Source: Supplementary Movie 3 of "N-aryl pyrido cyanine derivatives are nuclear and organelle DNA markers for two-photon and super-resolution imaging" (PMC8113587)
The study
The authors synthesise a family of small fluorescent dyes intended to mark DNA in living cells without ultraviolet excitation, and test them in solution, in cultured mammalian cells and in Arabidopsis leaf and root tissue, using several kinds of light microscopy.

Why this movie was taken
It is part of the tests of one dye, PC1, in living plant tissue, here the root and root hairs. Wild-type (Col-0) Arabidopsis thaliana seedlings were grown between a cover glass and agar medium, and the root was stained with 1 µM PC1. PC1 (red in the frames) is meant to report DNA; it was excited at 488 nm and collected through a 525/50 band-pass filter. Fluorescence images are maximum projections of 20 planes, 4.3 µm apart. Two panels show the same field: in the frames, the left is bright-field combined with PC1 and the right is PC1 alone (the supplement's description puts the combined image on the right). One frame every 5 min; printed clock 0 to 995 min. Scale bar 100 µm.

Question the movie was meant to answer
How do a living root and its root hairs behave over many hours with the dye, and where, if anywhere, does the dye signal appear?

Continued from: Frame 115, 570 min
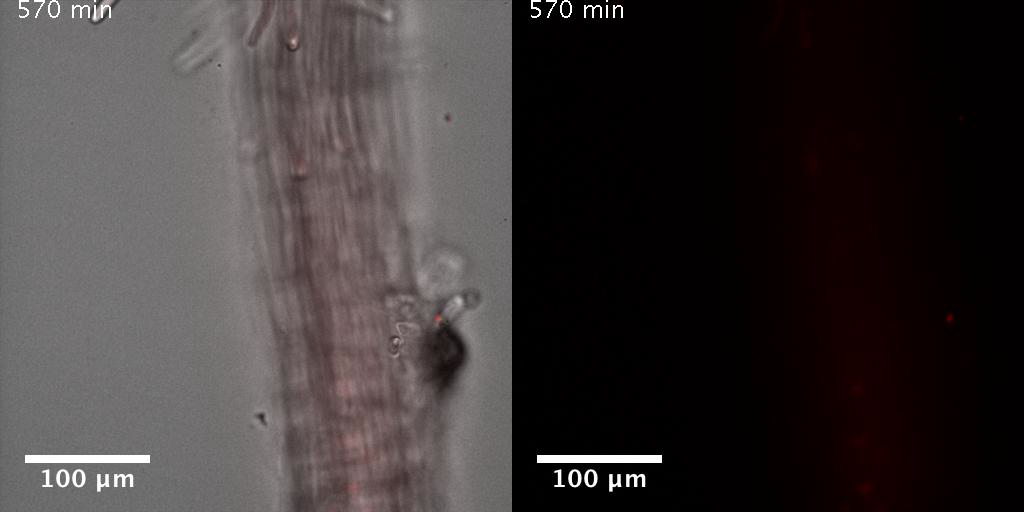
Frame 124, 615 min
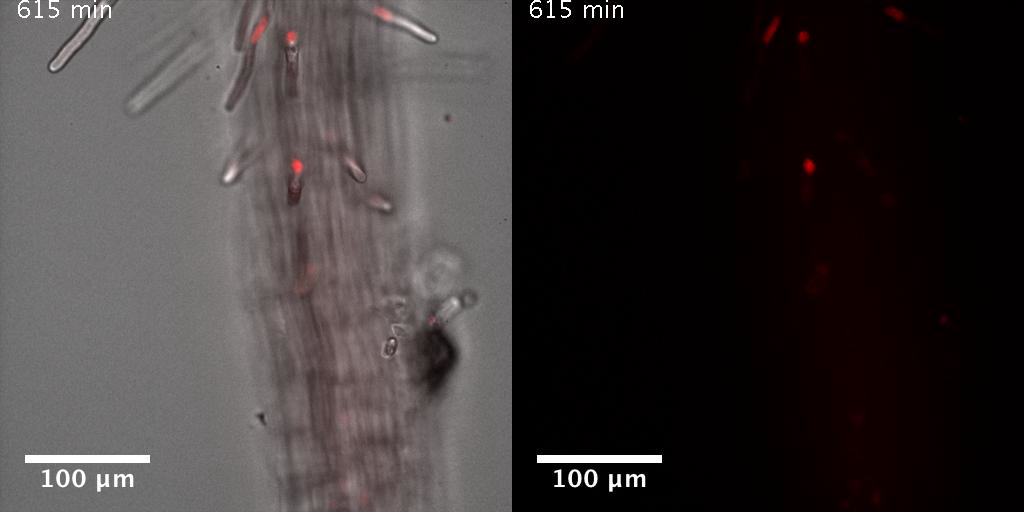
Hair cells are growing at their tips, and PC1 now marks what are very probably their nuclei. The longer hairs extend about 40-50 µm in 45 min, roughly 1 µm/min. They grow outward in different directions while the tissue bearing them moves only about 0.2 µm/min and the still-elongating tissue ahead about 0.7, so root movement cannot explain it. Shorter hairs also lengthen further forward.

Single compact PC1 spots brighten behind several hair tips. In one hair, a spindle-shaped spot comes into view by 600 min and keeps pace with the tip, about 65 µm behind it. This matches Arabidopsis hair nuclei, which actin positions behind the growing tip in other work. In a younger hair, the spot is faint at 590 min and bright by 610, still near the base.

My view that older cells label poorly therefore does not hold for hair cells. Their new, exposed walls may admit more dye, though nuclei moving into better focus could contribute. The curved faint signal further forward might mark the next hair-forming cell.

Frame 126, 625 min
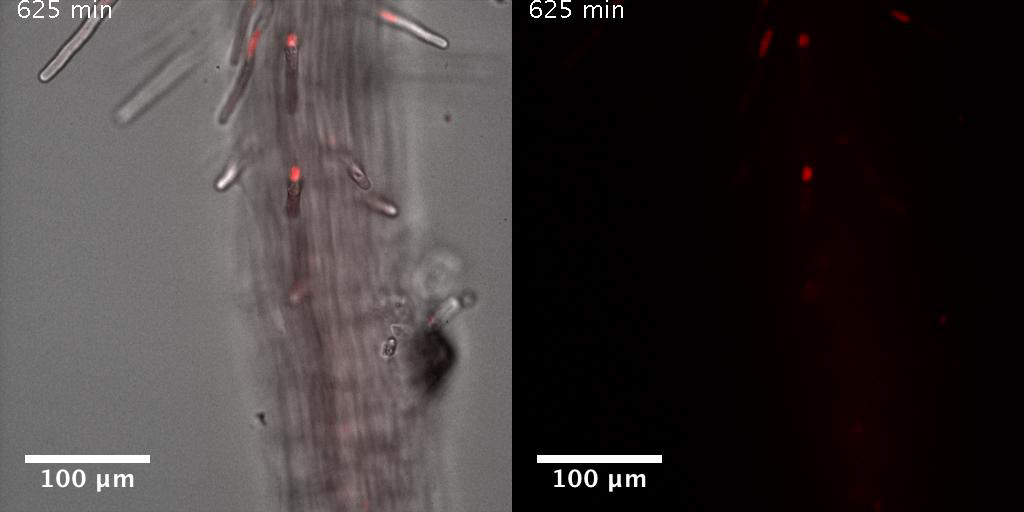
Hair cells keep growing at their tips in PC1, and nuclei in different hairs are at different stages of following. Longer hairs advance about 11-12 µm in 10 min, still roughly 1 µm/min, each along its own axis. In one flank hair the spindle-shaped PC1 spot moves almost as far as the tip, whereas in the long hair on the opposite flank it moves only about half as far. In the two hairs facing us, the compact spots also lag behind their lengthening tips. This fits nuclei that enter and follow later, as in Arabidopsis generally, rather than dye drifting with the tip.

The younger flank hairs extend more slowly, about 5-8 µm, so they may still be accelerating. The faint curved signal further forward dims while its front end moves about 10 µm; it remains only a possible hair initiation.

The tissue furthest forward, probably the last part of the elongation zone still in view, advances only about 4-5 µm, while the tissue bearing the longer hairs hardly moves. Hair growth and residual elongation therefore continue together without visible injury.

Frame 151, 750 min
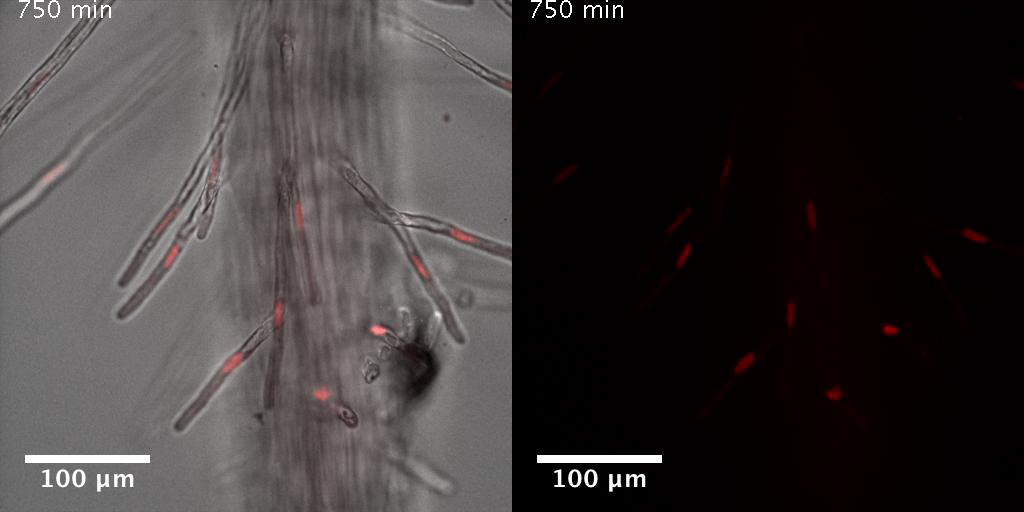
Hair cells now do most of the visible growing, while the tissue bearing them is almost stationary. Hair bases barely shift over 125 min, as expected once cells finish elongating; any root advance now comes from tissue ahead. Hair tips extend at about 1.0-1.25 µm/min, so the short hairs reached the longer ones' speed.

Nuclei, marked by PC1, follow in sequence. The faint curved signal was indeed a starting hair: its nucleus is distinct at the base by 665 min, turns into the tube around 690, and then moves outward with the tip. Nuclei change from compact to spindle-shaped as they enter the tubes, and in most followed hairs they now lie about 60-75 µm behind the tip. Such convergence favours regulated positioning, probably by actin, over passive drift.

PC1 signal now depends on hair stage. It falls by more than half in a nucleus already travelling through a hair facing us, from about 675 to 755 min, while the nucleus of the newest of these hairs brightens as it enters its tube. Light exposure of the whole field alone would not produce that order.

Further forward, new hairs appear by 710 min with PC1 brightening at their bases, including one that pushes out through the old cap debris, so initiation continues toward the tip. Sustained growth shows that labelled hairs remain active.

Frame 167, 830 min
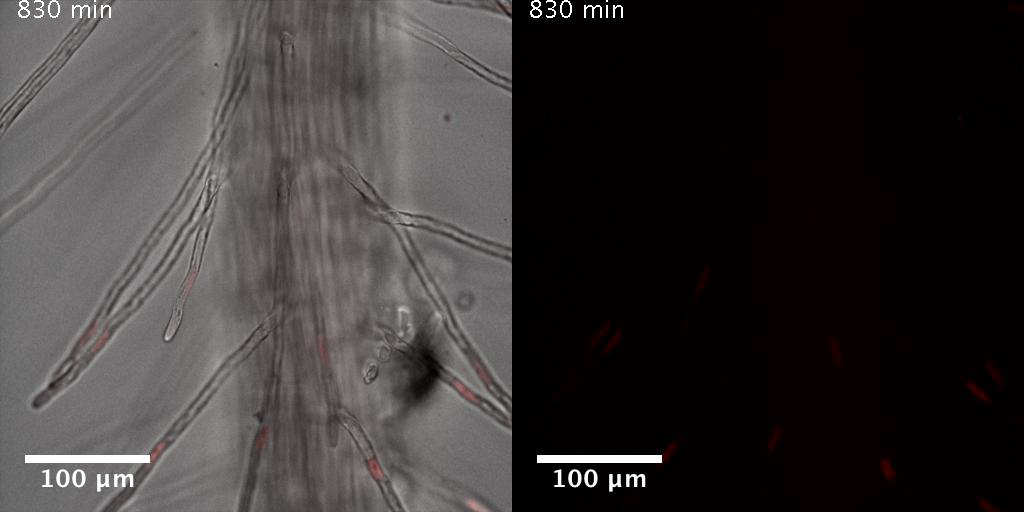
Hair cells keep growing at their tips, and the youngest nuclei have now made the move from cell body to tube. The PC1-marked nuclei of the hair by the old cap debris and of the hair just ahead of it start as compact spots at the base, enter the tubes at about 765 and 775-790 min, then become spindle-shaped and travel roughly 75-85 µm in all. Hair bases stay put while tips advance 1.0-1.4 µm/min. Longer hairs' nuclei move with their tips, mostly still 60-75 µm behind, though one slower hair keeps about 50 µm. Holding distance over about 100 µm of growth strengthens the case for active positioning, probably by actin. Behind the nuclei the tubes look clearer, probably where the vacuole fills the shank.

PC1 dimming reaches the hairs in order of age. Nuclei already travelling keep losing signal throughout, whereas the two youngest hold theirs until about 775 min and then fall to roughly 50-65% by 830, after entering their tubes. This staggered start points to something tied to hair stage, such as poorer dye supply or retention as the cell lengthens, in addition to any bleaching. DNA loss is less likely, because these nuclei keep their shape and motion and their cells do not slow.

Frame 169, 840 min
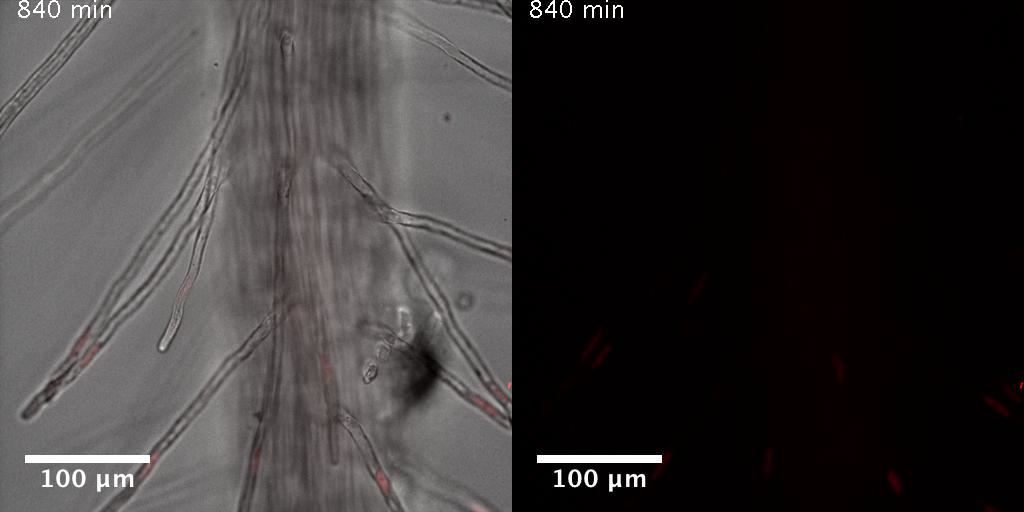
Hair cells keep growing at their tips, and their PC1-marked nuclei keep following, so the pattern at 830 min holds. In the neighbouring long hairs beside the root, the visible tip and both spindle-shaped nuclei advance about 13 µm in 10 min, with the nuclei still roughly 70 µm behind. The shorter hair next to them extends about 10 µm and keeps its closer spacing near 50 µm, so hairs appear to hold somewhat different distances.

Following is not perfectly even. Two nuclei in hairs near the old cap debris move about 20 µm, whereas most others move 8-17 µm. The one in the hair growing through the debris covers about 5 µm in the first 5 min and about 15 in the next, while the other moves more evenly. Their tips are outside the field, so either faster tip growth or a brief catch-up by the nucleus along actin could explain this.

PC1 stays dim but continues to outline whole, elongated nuclei. Growth shows no matching decline, which still favours bleaching or dye loss over DNA breakdown.

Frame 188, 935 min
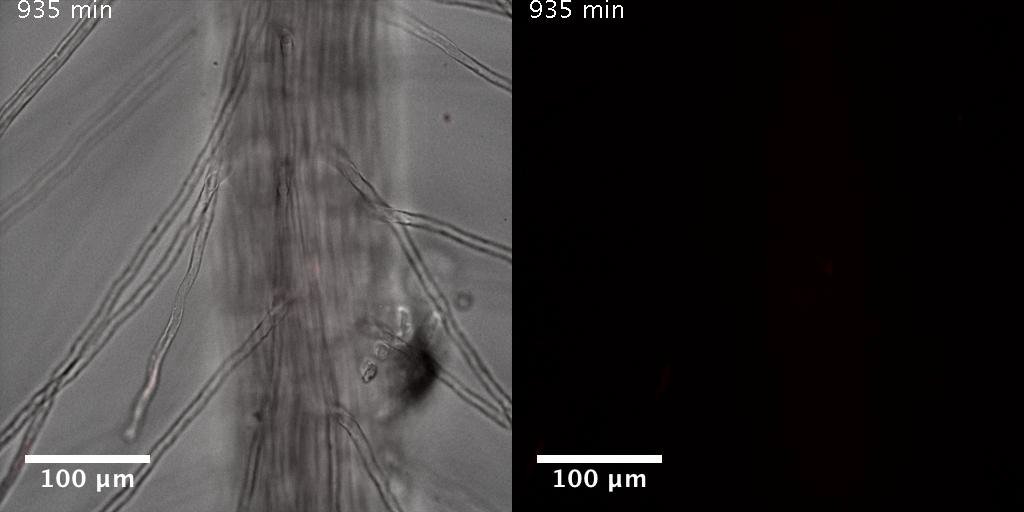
Hair cells keep extending and holding their nuclei behind the tip, while the root bearing them stays almost fixed. The short hair beside the root lengthens about 75 µm in 95 min and its PC1-marked nucleus travels nearly the same distance, keeping its roughly 50 µm spacing. That supports a distance regulated within each hair, probably by actin. Its growth eases steadily from about 0.9 to 0.6 µm/min. I can no longer say growth shows no decline, though its tip blurs and may be growing out of focus. The nucleus in the hair facing us moves faster, about 1.3 µm/min, before leaving view.

PC1 signal becomes very weak, partly because nuclei leave the field, but the short hair's moving nucleus also dims, which still favours bleaching or dye loss. Meanwhile a rounded spot appears over the root by about 905 min and stays nearly in place. It may be an epidermal nucleus shifting into focus or taking up dye; no new hair forms there.

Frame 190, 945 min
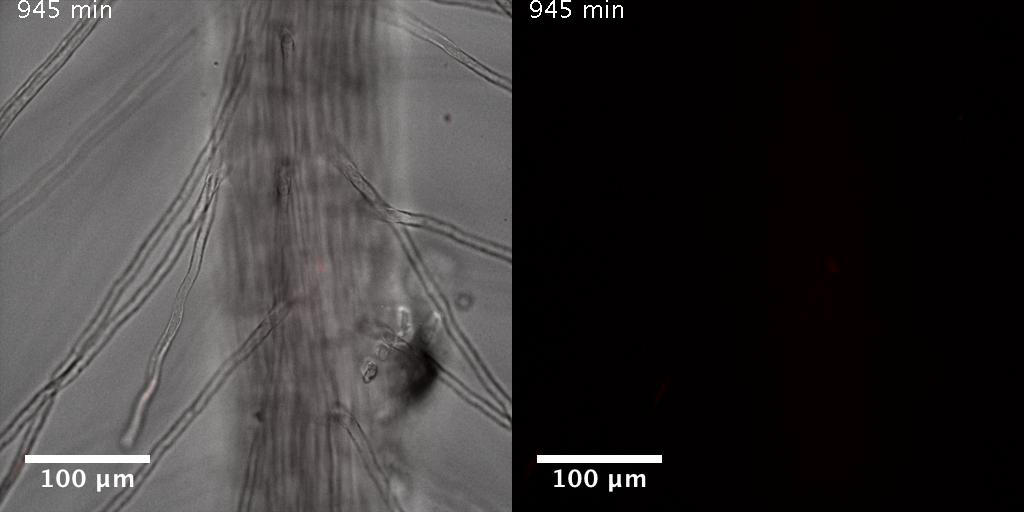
The short hair beside the root is still growing at its tip, and its nucleus is still following. The tip advances about 6 µm in 10 min, near 0.6 µm/min, while the PC1-marked nucleus moves about the same distance and stays roughly 50 µm behind. Spacing is therefore maintained even at the slower growth rate, consistent with nuclear movement being coupled to tip extension, probably through actin. Growth does not slow clearly further, but 10 min is too short to exclude a gradual decline.

Fine granular and refractile contents in this hair's shank and near its base rearrange between frames while the walls hold still. Cytoplasmic streaming or a shifting vacuole boundary would explain this in a living hair, though five-minute sampling cannot follow the flow, and focus may contribute.

The PC1 spot over the root stays nearly in place with no hair forming there, so it still fits a nucleus in a cell body, without proving one. Hair bases and root remain essentially fixed.

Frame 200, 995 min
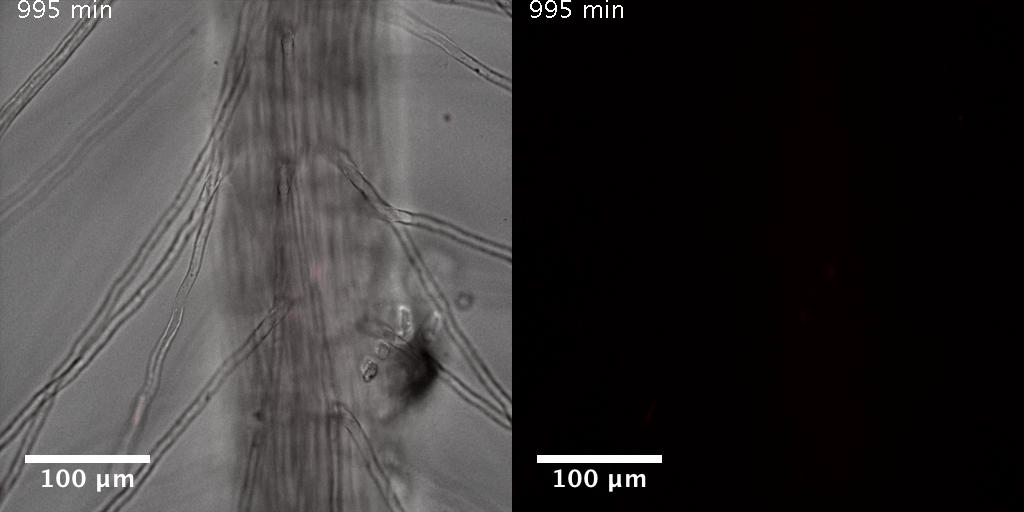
The short hair beside the root seems to be winding down. Its PC1-marked nucleus advances about 23 µm net in 50 min, under 0.5 µm/min against roughly 0.6 before. Most of that is done by about 980 min, with no clear advance afterwards, and it may even drift slightly back. The tip is now blurred and obscured, so I cannot tell whether its growth stops or only the nucleus does, nor whether the 50 µm spacing still holds. Maturation or a local obstacle could slow this hair, and accumulated dye or light stress remains untested.

Its contents still rearrange: by 995 min a clear segment with a rounded end stands out in the shank, probably a reshaped vacuole boundary, although focus could exaggerate it. Hair bases and root stay fixed, as expected of fully elongated tissue.

PC1 spots over the root, including a briefly clearer one at a hair base, fluctuate in brightness near the detection limit, so those changes say nothing reliable about DNA.

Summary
The root advances because cells made in the meristem lengthen behind it, and its mature epidermis then forms hairs that grow only at their tips. The tip advanced at about 1.2-2 µm/min, sliding past an old cap piece, and left the field by 245 min. The meristem behind it really slowed, from 1.9 to about 1.1 µm/min by 300-350 min, then recovered to about 1.5 by 390-445. From about 360 min the elongation zone crossed the view: by 445 min front tissue moved at 1.5 µm/min and rear tissue at 0.5. Later slowing of tracked tissue (from 445 min) is expected as it leaves this zone, so the root's own rate after that is unknown.

Hairs appeared from about 520-530 min, where elongation was ending, and grew at about 1-1.4 µm/min from stationary bases. Their nuclei entered the tubes, became spindle-shaped and followed the tips, mostly 60-75 µm behind (750-830 min). PC1 dimmed in each nucleus after it entered its tube, first in older hairs (from about 680 min) and last in the youngest (from about 780), and was nearly gone by 995 min. One short hair slowed from about 850 min, and its nucleus had almost stopped by the end.

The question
The movie answers the question partly. It clearly shows that root tissue and hairs keep growing for many hours in PC1. Signal appears as about one compact spot per cell in the cap and meristem (200 and 380 min) and as single spindle-shaped bodies that move through growing hairs (750 min). Position, shape and movement make these very probably nuclei, and higher-resolution movies of the same study show PC1 in round nuclei of root tips, but no independent DNA marker confirms it here. Some haze could be organelle DNA, which the study also reports PC1 to mark in leaves. Labelling is uneven: older root cells are mostly dark, and hair signal has nearly vanished by 995 min although most hairs had lengthened greatly. The temporary slowing has no known cause. Without undyed or unilluminated controls, mild effects on growth cannot be excluded.

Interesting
Hair nuclei keep a hair-specific distance from the tip: about 50 µm in one slower hair, 60-75 µm in most others. In other work, stiffer medium slows hairs and shortens this distance (PMC11178823), so local resistance could explain the slow hair. I am confident of the following, moderately of the tuning. Growing hairs across agar of different stiffness, with a nuclear reporter, would test it.

Labelling changes with cell stage: strong in meristem, weak in older cells, strong in young hairs, then fading in each hair after its nucleus enters the tube. The staggered fading argues against light exposure alone; dye entry or retention may change as cells expand. Confidence is moderate, since depth and bleaching contribute. Comparing PC1 with an H2B reporter, and adding fresh dye late, would help.

Small, irregular bright spots overlie the meristem's rear. One vanishes at 405-425 min and the next at about 450-485, while nuclei beside them keep their signal. This fits lateral root cap cells dying one after another and clearing their nuclei where elongation starts. Confidence is moderate, because no death marker is present. A cell-death reporter such as pPASPA3, or bfn1 mutants, would test it.

